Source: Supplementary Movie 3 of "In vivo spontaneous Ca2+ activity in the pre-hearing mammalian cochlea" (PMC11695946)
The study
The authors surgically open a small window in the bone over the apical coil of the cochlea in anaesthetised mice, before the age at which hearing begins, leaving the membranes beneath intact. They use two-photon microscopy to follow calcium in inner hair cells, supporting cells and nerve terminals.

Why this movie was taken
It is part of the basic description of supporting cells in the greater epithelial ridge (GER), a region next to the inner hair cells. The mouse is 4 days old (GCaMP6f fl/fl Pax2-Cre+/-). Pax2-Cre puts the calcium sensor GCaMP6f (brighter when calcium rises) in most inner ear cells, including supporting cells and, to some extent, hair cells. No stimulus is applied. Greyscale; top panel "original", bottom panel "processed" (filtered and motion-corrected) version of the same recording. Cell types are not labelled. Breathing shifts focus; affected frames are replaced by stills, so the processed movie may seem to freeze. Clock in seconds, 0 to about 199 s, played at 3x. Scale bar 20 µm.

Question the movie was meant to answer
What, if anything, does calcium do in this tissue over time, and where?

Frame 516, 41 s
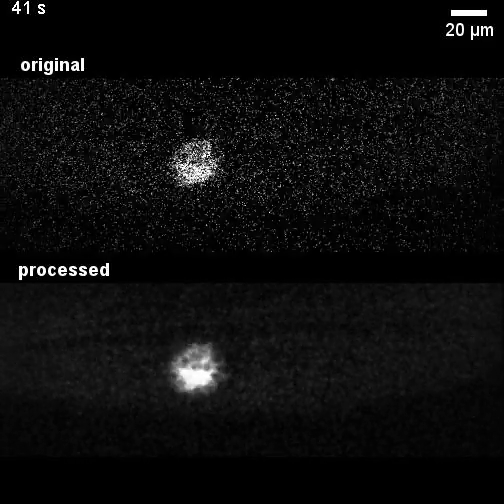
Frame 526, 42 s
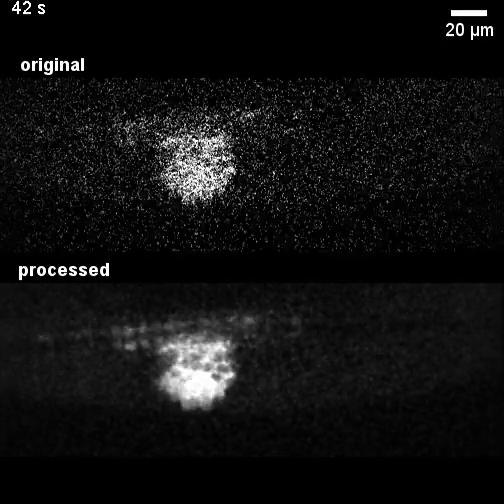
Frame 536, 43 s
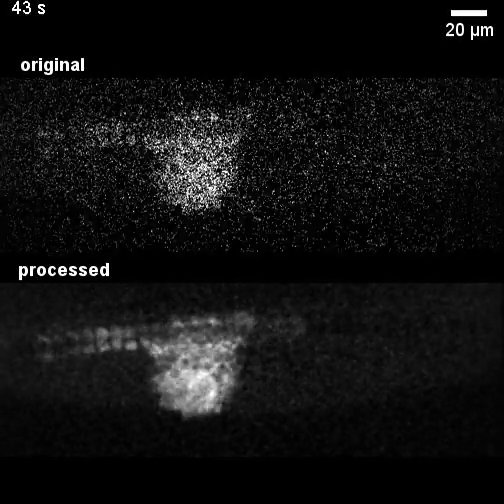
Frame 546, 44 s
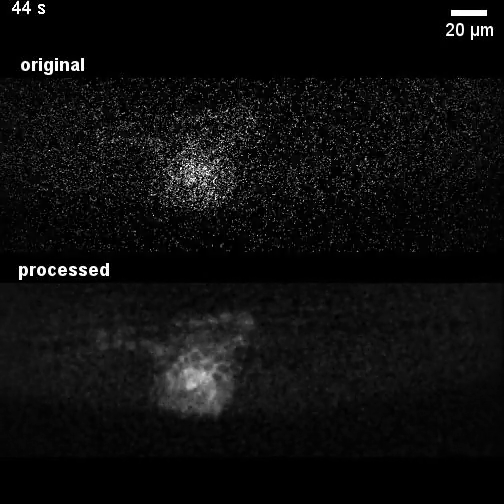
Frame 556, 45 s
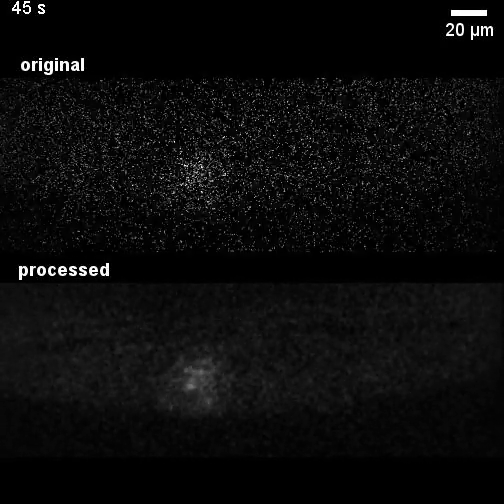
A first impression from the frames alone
A ridge patch about 50 µm wide is accompanied by a lateral response about 150 µm long, with no ridge activity beside its far ends. Seen: as the ridge patch grows from about 29 to 50 µm, cells at the hair cell row light over about 150 µm. They reach further on one side (the ladder), while the ridge beside the ladder stays dark. The rows fade before the ridge core. Known: in explants, potassium released by supporting cells depolarises inner hair cells, and ATP can also act on hair cells. Inference: a fast extracellular or electrical influence may synchronise a stretch of row about three times wider than the calcium wave, so ridge calcium area would underestimate how many hair cells are engaged. ATP acting on phalangeal cells is the main alternative. A focus shift is less likely, because the rows also appear in the original recording and track the event.

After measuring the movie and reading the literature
Hair cell response outreaches one calcium wave
In the ear of a live newborn mouse, one calcium wave about 55 µm wide in the supporting cells came with activity in a roughly 150 µm stretch of the hair cell row; this is real, but it is the very event the authors show and analyse in their paper.

What could not be tested comes first: with one sensor in both cell types and no blocker, these movies cannot say what carries activity along the row.

Before hearing begins, supporting cells in the ridge beside the inner hair cells make calcium waves that excite the hair cells. The first reader noticed one wave with a much longer lit row at the hair cells and a quiet ridge beside its ends.

The observation holds for that event. The ridge patch grew from 37 to 52-59 µm and the row to about 151 µm, further on the left. The ridge beside the ladder stayed at baseline. The ladder peaked at 40 units; no other frame exceeded 3.8. The unprocessed panel shows the same, with a row of about 127 µm. Frames 517-569 contain no stills.

It is not a rule. Of seven ridge events measured, one shows the large excess, one a small and passing one, and five none. The row also lit three times without a ridge event.

Which cells light up? At rest hair cells appear as dark bodies between brighter supporting cells. Eight of eight upper spots of the left ladder lie on eight of eight dark bodies. Against this, a strip through the whole ladder gives no significant match (p = 0.28), and the right tail is mixed. Where the 127 s wave reaches the row, bright walls outline dark bodies instead. The left rungs are therefore probably hair cells; the right tail is unresolved. Movie 2, with the sensor in hair cells only, shows row events about 100 µm long, which proves that hair cells can do this but not that a wave started it.

The left row was recruited at about 58 µm/s and the ridge grew at 23-27 µm/s, but the order elsewhere in the row is not simply outward at 0.4 s sampling.

This is not new. The abstract states it, and the Results quantify it over 116 events: 34 µm waves, 87 µm of hair cells, 61 against 22 µm/s. Fig. 5a is this very event, and Movie 5 is the same recording, not a repeat. Supplementary Fig. 7 shows another mouse. The authors suggest potassium; a 2026 review calls the mechanism unknown. The main rival, a fast supporting-cell flash reported in explants, is made less likely by the rung positions but not excluded. Nothing is left as new.

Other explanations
1. ATP acting on phalangeal cells, or a fast supporting-cell flash ("calcium lightning", explants: 70.6 µm/s, 175 µm). For: similar speed, length and trigger; whole-ladder phase test not significant; right tail unresolved. Against: 8 of 8 left upper spots on hair cell positions. About 12%.
2. Ridge calcium out of focus beneath the ladder. Against: ridge beside the ladder at baseline; rungs sharp and cell-spaced. About 4%.
3. Focus shift or breathing. Against: seen in the raw panel; no other frame reaches a tenth of the ladder signal. Under 2%.
4. Scatter or bloom from the saturated patch. Against: signal confined to the row, in cells, up to 59 µm beyond the patch. Under 1%.
5. Coincident independent firing. For: row-only events occur in this recording. It cannot explain the whole row but could add single far cells. About 2% as main cause.

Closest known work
PMC11695946 (source, opened): nearest; same event, same claim, quantified. Nothing of the finding is left as new.
PMC13237392 (2026 review, opened in part): restates it, mechanism unknown, suggests potassium build-up.
PMC13402436 (2026, opened in part): explants, mostly rat; fast long flash in supporting cells, 70.6 µm/s, 175 µm; differs in cell type and preparation.
PMC6262317 (opened in part): explants; removing phalangeal cells reduces hair cell synchrony, which speaks for a role of those cells.
PMC7015667 (opened in part): P2RY1, potassium efflux, extracellular space.
PMC6484507 (opened in part): ridge waves synchronise outer hair cells.
PMC8871368 (abstract only): TMEM16A deletion disrupts waves.

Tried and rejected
Movie 5 as a replicate: same recording. Whole-ladder and body-row phase tests: not supportive at zero shift. Right-tail identity: mixed. Skip-ahead recruitment: not upheld in raw frames. A rule that hair cells out-reach every wave: 5 of 7 events speak against it. Tests that could not be run here: separate sensors per cell type, P2Y1 or TMEM16A loss, faster sampling.

